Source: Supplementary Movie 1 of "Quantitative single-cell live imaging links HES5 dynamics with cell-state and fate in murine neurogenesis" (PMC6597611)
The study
The authors culture live slices of embryonic mouse spinal cord and follow the transcription factor HES5, a Notch target expressed in neural progenitors, in single cells in the tissue.

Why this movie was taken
To track single nuclei and their HES5 level together. It shows a transverse ex vivo slice of E10.5 Venus::HES5 Sox1Cre:ERT2 R26R-H2B::mCherry spinal cord. Yellow is Venus fused to endogenous HES5 (one allele tagged). Magenta is H2B::mCherry, marking nuclei of a mosaic subset of SOX1+ cells and their progeny after low-dose tamoxifen 18 h before imaging. The dashed line is the approximate position of the ventricle (apical side). Four dots (black, cyan, green, pink) mark example cells; the same-coloured plots at right give each cell's normalised Venus::HES5 intensity over 12 h. "Cluster 1-4" are groups from hierarchical clustering of intensity traces. Confocal, one image every 15 min, 0 to 12 h (clock in frame). Scale bar 30 µm.

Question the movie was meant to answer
How do individual nuclei move relative to the ventricle over 12 h, do they divide, and is this related to their HES5 expression over time?

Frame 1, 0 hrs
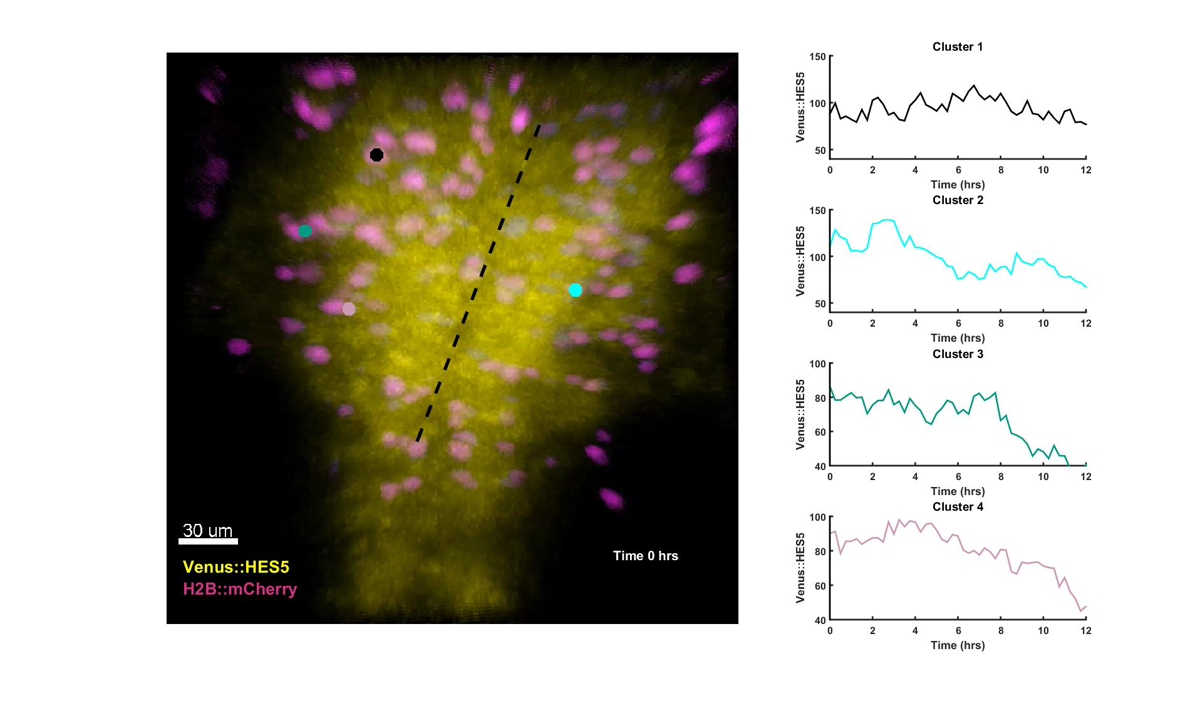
This slice holds the neural tube's pseudostratified epithelium, where progenitors span from the ventricle to the basal surface while their nuclei shuttle between the two. In this epithelium generally, nuclei divide at the ventricle and replicate DNA more basally. Notch signalling from neighbours induces HES5, which represses proneural genes and its own promoter; HES5 protein is short-lived, so Venus::HES5 can follow changes in its production within hours. Cells leaving the cycle lose HES5 and settle basally as neurons. H2B::mCherry instead is stable and inherited, so it still marks a nucleus after HES5 is gone.

At the start, the progenitor zone is intact: Venus::HES5 fills a broad domain on both sides of the ventricle, brightest centrally and fading basally, with uneven levels between neighbours. Mosaic H2B::mCherry nuclei lie at many depths within it, as expected of asynchronous nuclear migration. The outermost labelled nuclei have little or no Venus and are probably differentiating progeny, although lower Venus detection at the slice edges could contribute. All four marked nuclei start away from the ventricle, the Cluster 3 cell farthest and the Cluster 2 cell nearest, with the highest starting HES5. Following them will test whether a nucleus's movement or division accompanies loss of HES5, or whether position fluctuates independently.

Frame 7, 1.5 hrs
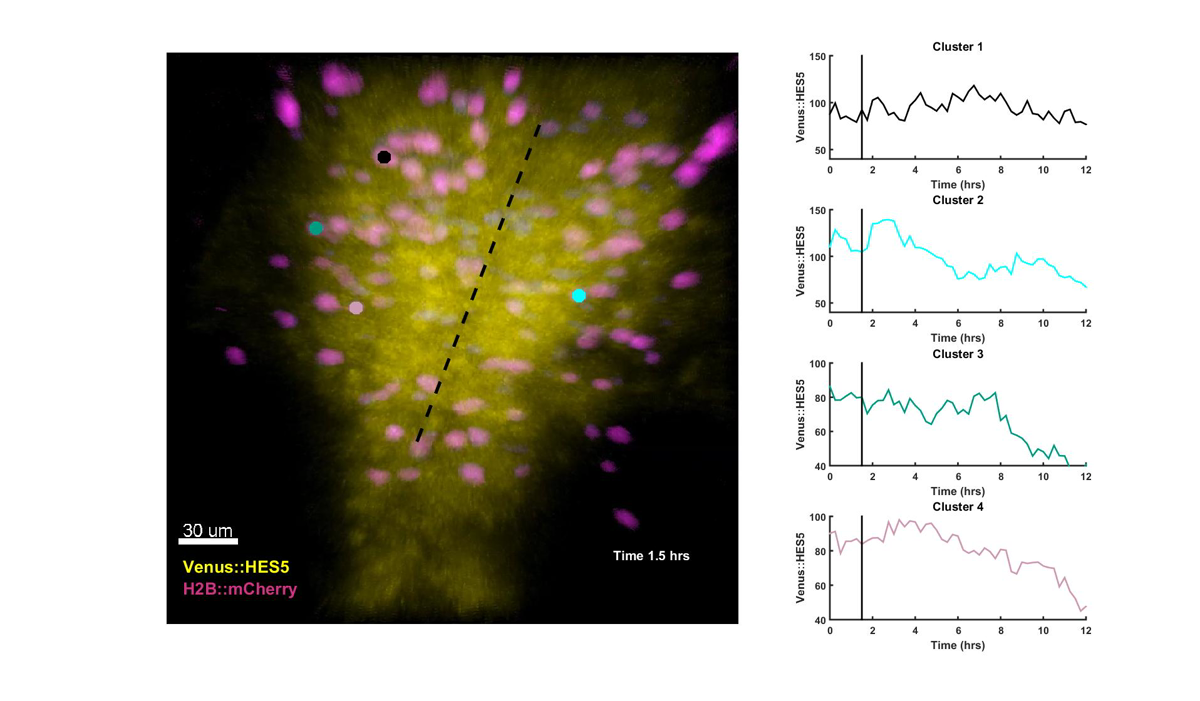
The progenitor zone is still maintaining itself over these 90 minutes, and none of the four followed cells shows exit from the HES5-positive state. Their levels wander separately: the Cluster 2 cell peaks early, then falls back to just below its starting level, the Cluster 4 cell dips and largely recovers, and the Cluster 1 cell rises, falls and rises again. Such asynchrony is expected where a short-lived protein represses its own promoter and each cell receives its own Notch input, though measurement noise probably accounts for some of the smallest 15-minute changes.

The nuclei barely travel. The Cluster 1, 3 and 4 nuclei end about 3–4 µm closer to the ventricle and the Cluster 2 nucleus, on the opposite side, slightly farther away. Labelled nuclei around Cluster 2 shift outward by a similar 2–3 µm, so its movement is probably tissue spreading. The other side shows no matching bulk shift towards the ventricle, so the three small apical displacements are more likely local jostling among crowded nuclei than either drift or directed migration. None of the marked nuclei reaches the ventricle or visibly divides, so HES5 is fluctuating here without mitosis or a large change in depth.

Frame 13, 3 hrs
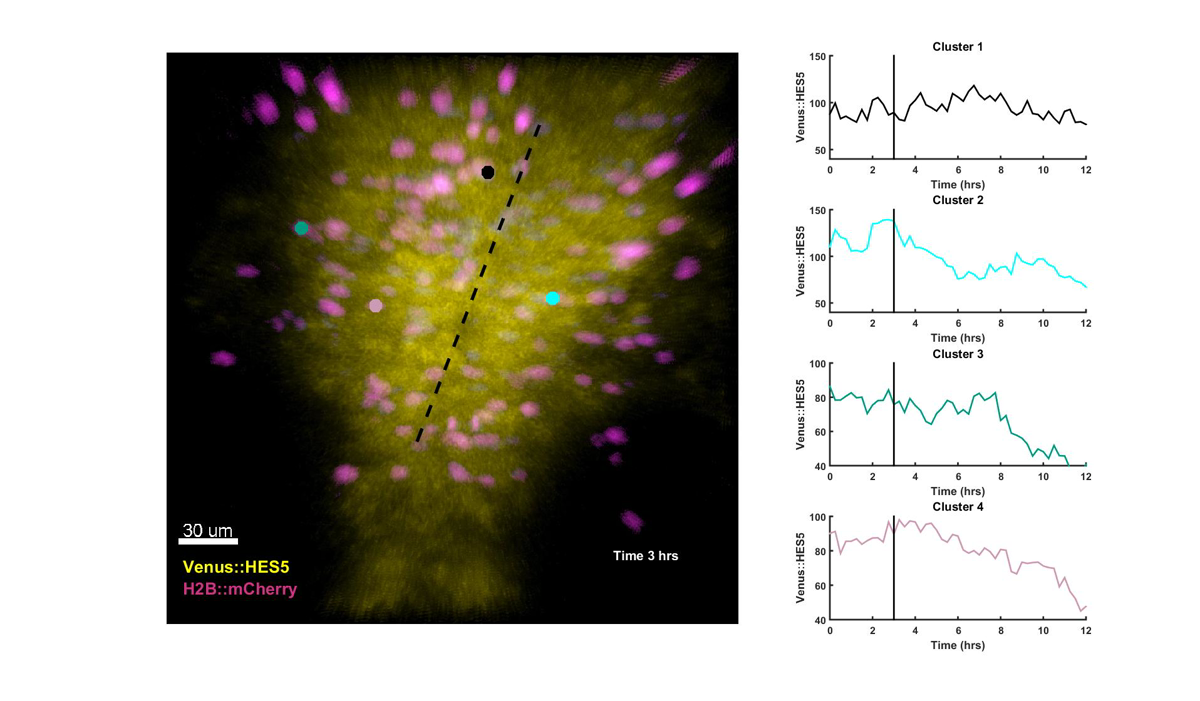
The Cluster 1 progenitor now moves its nucleus apically, the first large shuttling event among the followed cells. It creeps about 10 µm in the first hour, then covers roughly 40 µm in 30 minutes, stopping about 15 µm short of the ventricle. In other neuroepithelia, such dashes typically occur in G2, driven by actomyosin or microtubule motors, so this cell is probably preparing to divide; no division is visible yet. A comparable 42 µm journey took about 96 minutes on average in E11 mouse forebrain [PMC11659106], so this burst is unusually fast and a tracking switch between crowded nuclei cannot be excluded. Its HES5 rises to about 105 before the dash, then returns near its 1.5 h level, so reaching the apical zone brings no sustained change.

The Cluster 2 and 4 nuclei, on opposite sides, move about 10 µm apically while the Cluster 3 nucleus drifts several µm basally, a pattern that uniform tissue drift cannot explain. Cluster 2 HES5 climbs to nearly 140, Cluster 4 rises modestly, and Cluster 3 dips and mostly recovers. All four cells remain HES5-positive.

Other progenitors are dividing. Near the far end of the ventricle, an unmarked nucleus rounds up by 2.75 h and at 3 h is replaced by two thin, parallel bodies about 12 µm apart, the form expected of separating chromosomes in anaphase.

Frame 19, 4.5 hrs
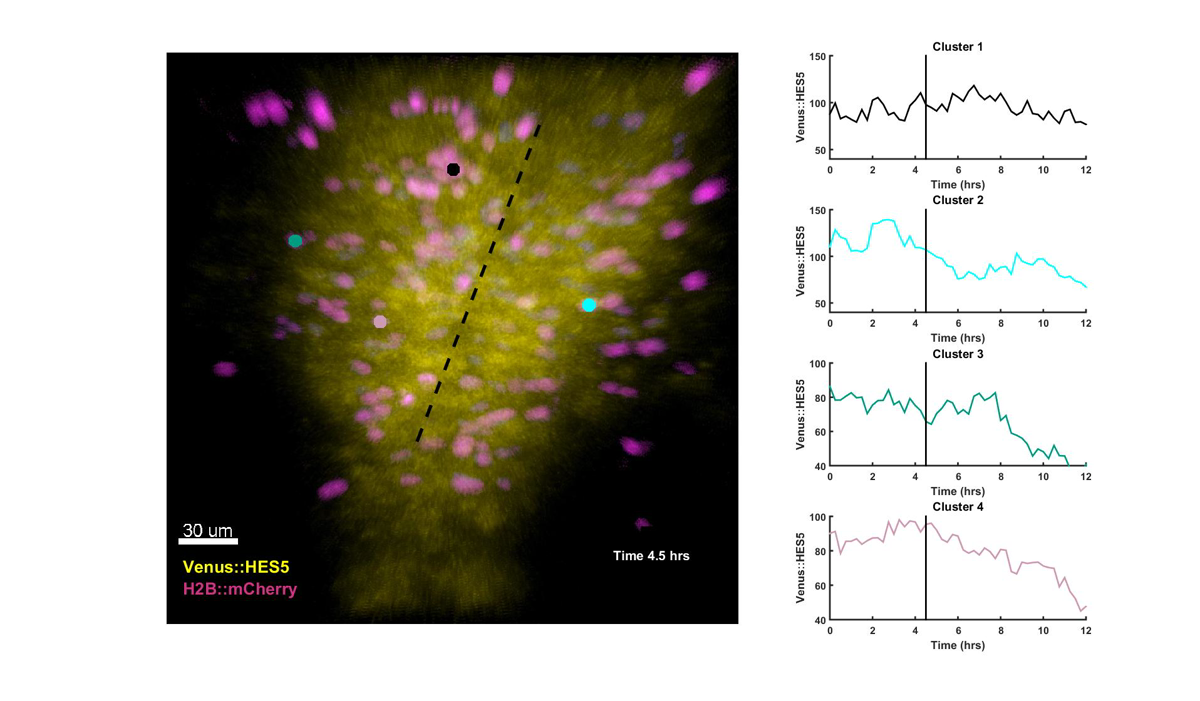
The Cluster 1 progenitor reverses its nuclear migration. Its nucleus gets to about 10 µm from the ventricle by 3.25–3.5 h, then returns to about 32 µm, with the largest basal step in the last 15 minutes. In other neuroepithelia, a brief apical visit followed by basal return usually brackets mitosis, with daughters returning in G1, displaced partly by crowding neighbours. Here the marker hides the nucleus and no rounding is seen. At 4.5 h a dimmer nucleus lies where the marked one had just been; it could be a sister, an uncovered neighbour or a sign that the tracker switched, so division is plausible but unproven. Beside it, an unmarked nucleus that had reached the ventricle from the opposite side by 3 h becomes two compact bodies about 8 µm apart at 3.25 h, probably a mitosis. Cluster 1 HES5 dips at the closest approach, peaks near 110 by 4.25 h, then eases, so basal movement does not mean losing HES5.

The Cluster 2 nucleus also moves about 18 µm basally, while its HES5 falls from nearly 140 to about 105, still progenitor-like. Outer neighbours on that side shift outward too, so tissue spreading probably contributes. Cluster 3 keeps its depth yet dips to about 66, while Cluster 4 stays near its high point and ends about 5 µm nearer the ventricle. The same direction of travel thus accompanies different HES5 courses.

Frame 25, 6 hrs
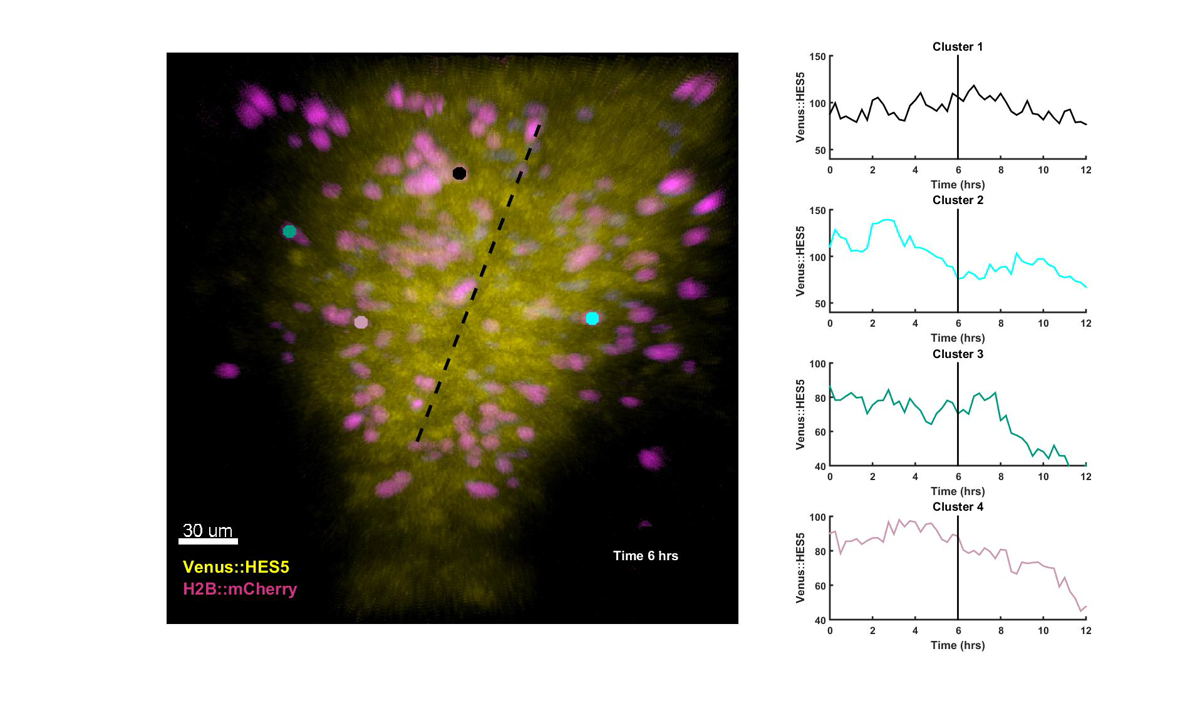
The progenitors now change HES5 output far more than nuclear depth. The Cluster 2 cell falls from about 105 to 76, just over half its 3 h peak, while its nucleus ends only 4–5 µm further basally. Large-scale migration is therefore not needed for the fall. Weaker Notch input or self-repression of a short-lived protein would suffice, and the level alone cannot distinguish a trough from the start of differentiation. At 5 h its main marker sits for one time point on a nucleus about 30 µm nearer the ventricle, while a smaller marker stays on the original. That apical nucleus was already there before and remains afterwards unmarked, so this is a tracking artefact and not a pair of sisters.

The Cluster 4 nucleus moves about 9 µm basally, mostly in the last 45 minutes, but its HES5 drops from about 96 to the mid-80s before that, so here the decline precedes movement. Cluster 3, still outermost, rebounds to about 77 and then eases, while Cluster 1 fluctuates up to about 110 near its earlier depth. None of the four visibly divides, although an unmarked nucleus on the Cluster 2 side, about 15 µm from the marked ventricle, compacts at 5 h and appears as two bodies about 9 µm apart at 5.25 h, probably a mitosis.

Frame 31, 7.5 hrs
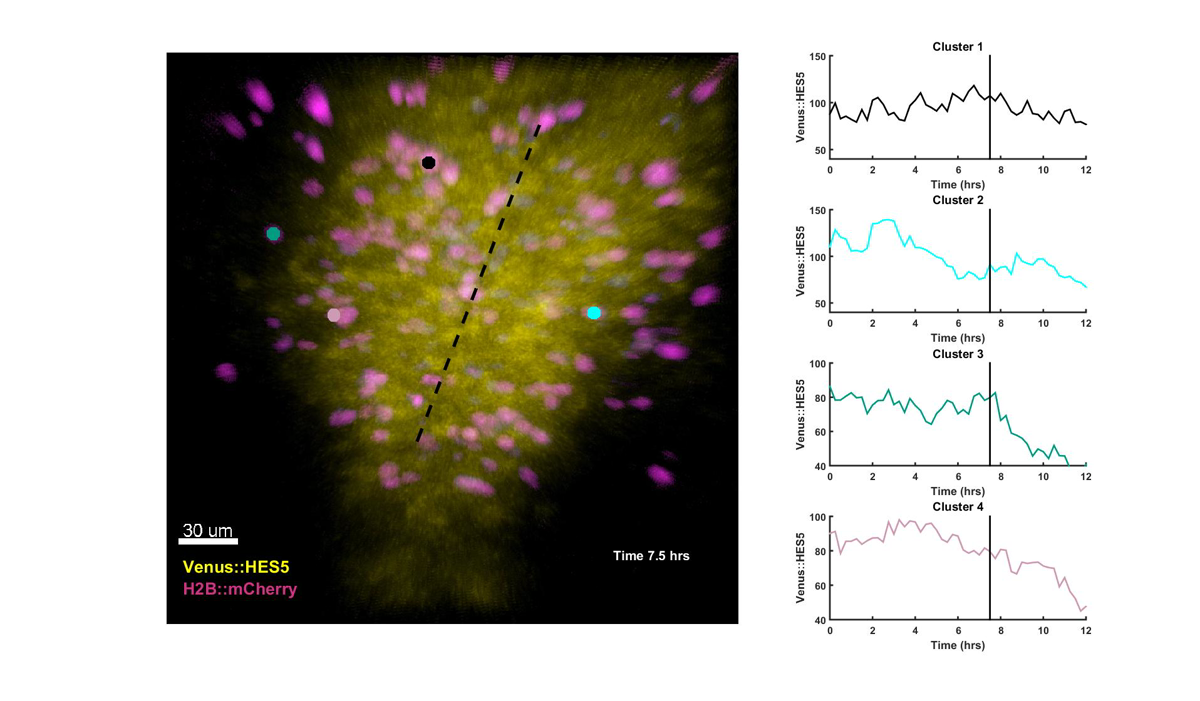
Two progenitors on the same side of the ventricle now send their nuclei basally without a matching fall in HES5. The Cluster 1 nucleus holds its depth until about 6.75 h, when its HES5 peaks near 118, then retreats about 15 µm while HES5 eases only to about 107, still progenitor-like. This is much slower than its earlier apical dash and fits a passive G1 return, though division remains unproven. The Cluster 4 nucleus moves about 14 µm over the same period, but its HES5 falls to about 80 before the movement and then stays nearly level. Outer labelled nuclei on that side barely shift, so uniform drift is not the cause. The nucleus beside Cluster 4 is probably a neighbour rather than a sister, so a tracking switch is possible.

Cluster 2 keeps its depth as its HES5 recovers from about 75 to 90, favouring a reversible trough over committed differentiation at 6 h. Cluster 3, still outermost and creeping outward, rises to about 80, so a basal position alone does not switch HES5 off.

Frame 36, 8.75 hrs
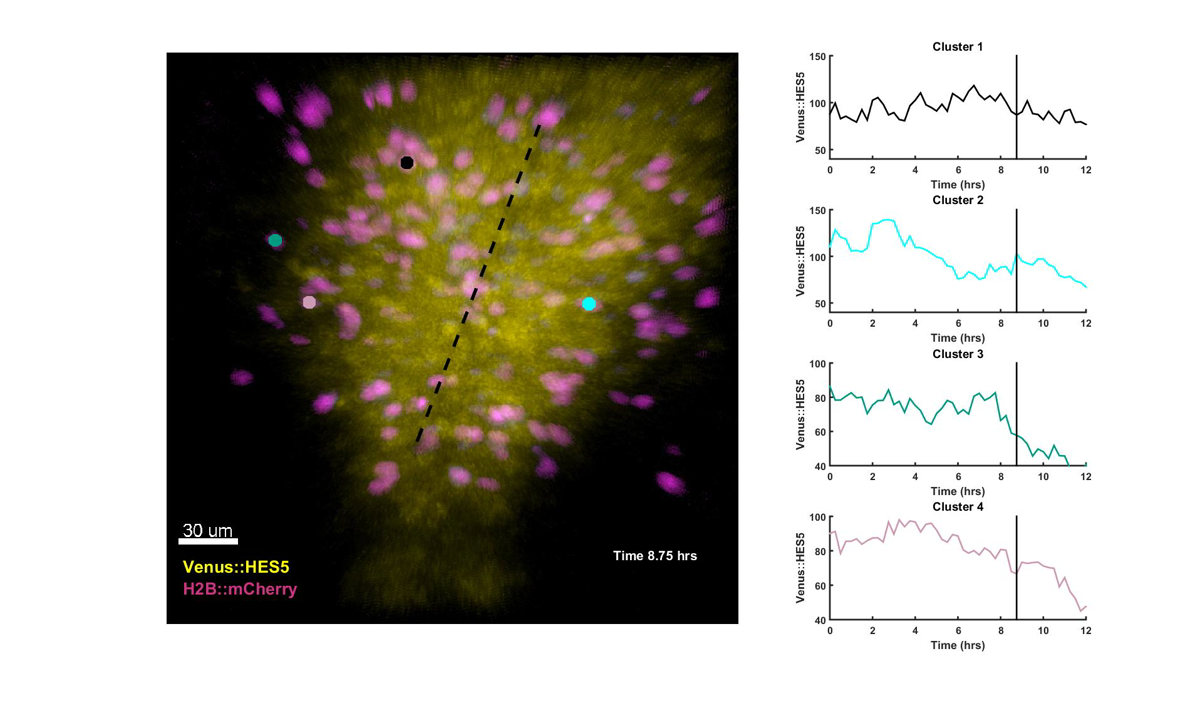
The Cluster 3 progenitor now cuts its HES5 output without moving its nucleus, making it the strongest candidate so far for leaving the progenitor state. After holding near 83 until 7.75 h, its HES5 drops abruptly, then settles near 58, below every earlier dip, while the nucleus keeps its outermost depth. With a reported HES5 half-life of 80–90 minutes [PMC13286377], this suggests a sharp fall in synthesis, perhaps from reduced Notch input, though a trough that later recovers is still possible. The first 15-minute step, to about 67, is steeper than decay alone allows, so noise probably exaggerates it, and the Venus visible at the rim of this nucleus had been fading for hours. Arrival at this depth preceded the plotted fall, so position may permit differentiation but does not appear to trigger it directly.

The Cluster 1 and 4 nuclei move another 10–13 µm basally, mostly after 8.25 h, and now their HES5 falls alongside, to about 87 and 66. Outer nuclei on that side share no clear direction, and Cluster 4's neighbour stays behind, so drift does not explain most of this movement. Cluster 2 jumps to about 103 while moving only about 4 µm apically, supporting a reversible trough. No marked cell visibly divides.

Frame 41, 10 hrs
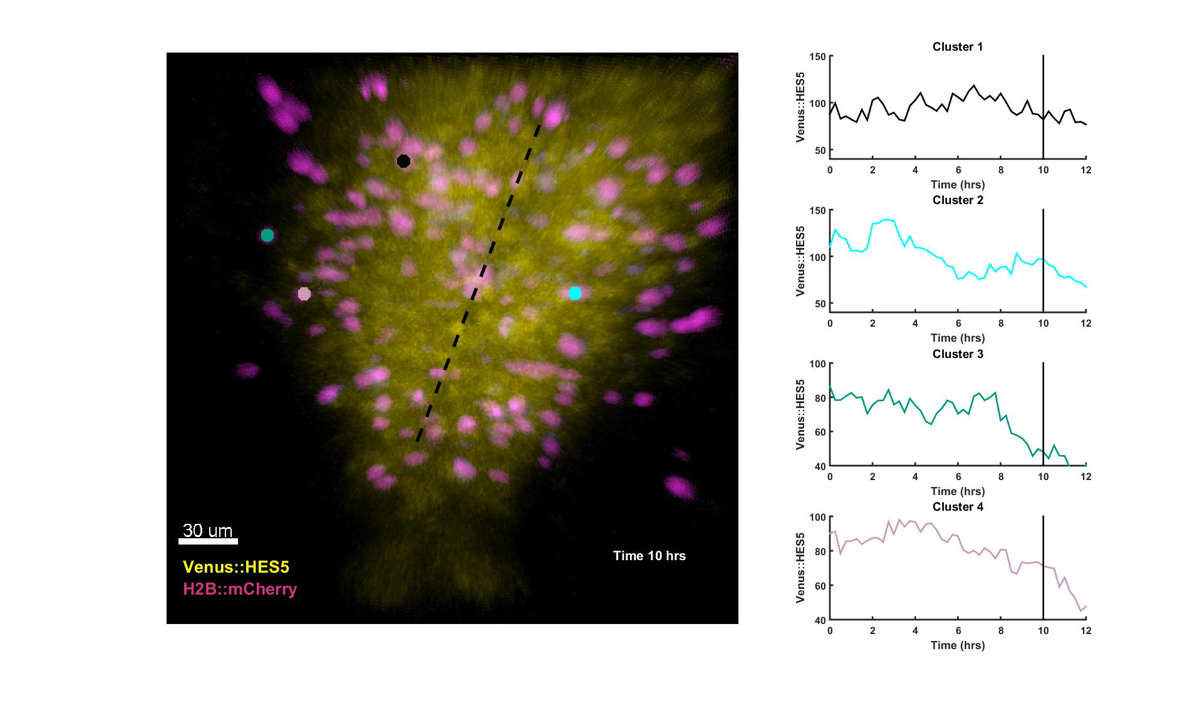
The Cluster 3 cell continues towards a low-HES5 state, now more slowly: it falls from about 58 to 46 by 9.5 h, then hovers near 48. The initial drop from 83 to 58 in an hour is close to what a 1.5 h half-life alone would allow, whereas decay alone would have brought it to about 33 by now. So probably some synthesis persists, although background signal could set a floor. The nucleus remains outermost and creeps about 5 µm basally, after most of the HES5 loss, which still favours differentiation over a brief trough.

The Cluster 4 cell rebounds to about 73 by 9 h and holds near there, so part of the earlier fall alongside basal movement was transient. Cluster 1 rises to about 100, then slips to 82 with little change in depth. Cluster 2 moves about 8 µm apically, mainly after 9.25 h, while HES5 stays in the 90s. Slight drift may contribute, but outer nuclei do not share one direction. No marked cell visibly divides.

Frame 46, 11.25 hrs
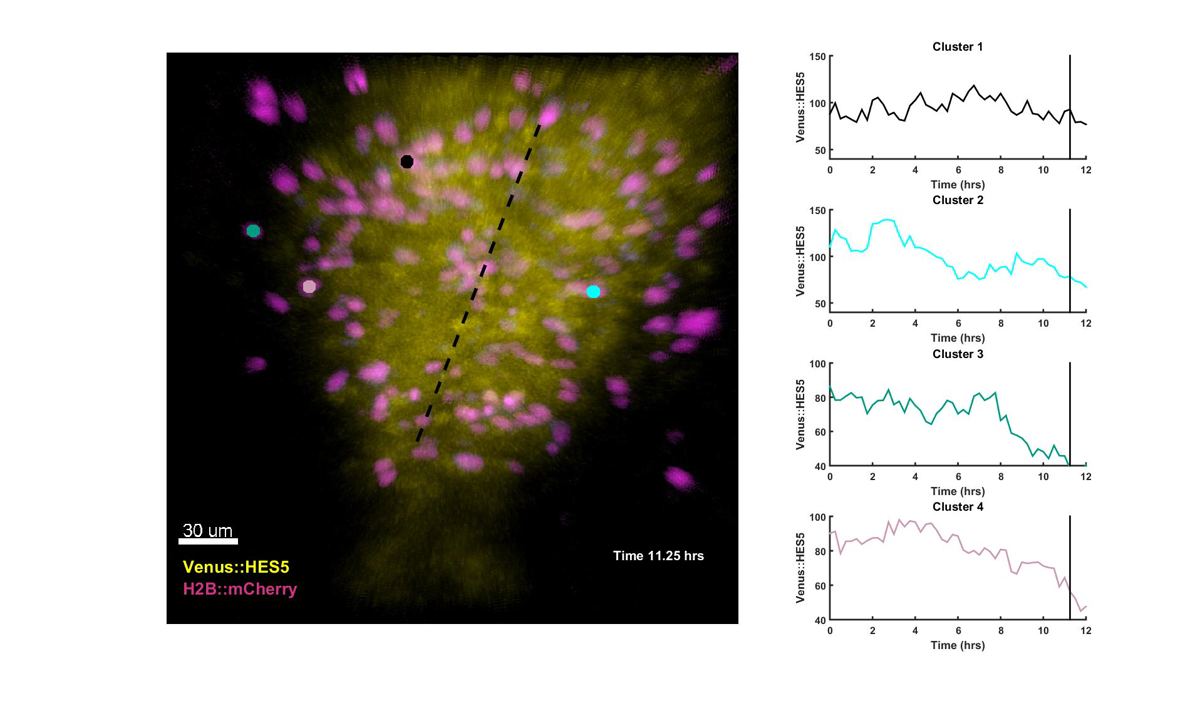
The Cluster 3 cell moves further towards a low-HES5 state, supporting differentiation over a brief trough. Its level wavers between 44 and 51 until 10.75 h, then reaches 40, about half its 7.75 h value. Its nucleus shifts about 7 µm basally, mostly by 10.5 h. Other outer nuclei on that side mostly shift basally too, typically by 3–4 µm, so tissue spreading may account for about half of this. Basal settling may accompany late HES5 loss, but without a neuronal marker, neuronal fate remains inferred.

The Cluster 4 cell resumes its decline, from about 70 to 57 after 10.5 h, with its depth almost unchanged. Decay alone would lower it further, so production is probably reduced rather than stopped. This makes its earlier rebound look like a fluctuation on a longer downward trend.

The Cluster 2 nucleus moves about 8 µm basally as HES5 falls from 97 to 78, back near its earlier trough from which it recovered, so this need not mean commitment. Cluster 1 stays at its depth, fluctuating between about 78 and 92. None visibly divides.

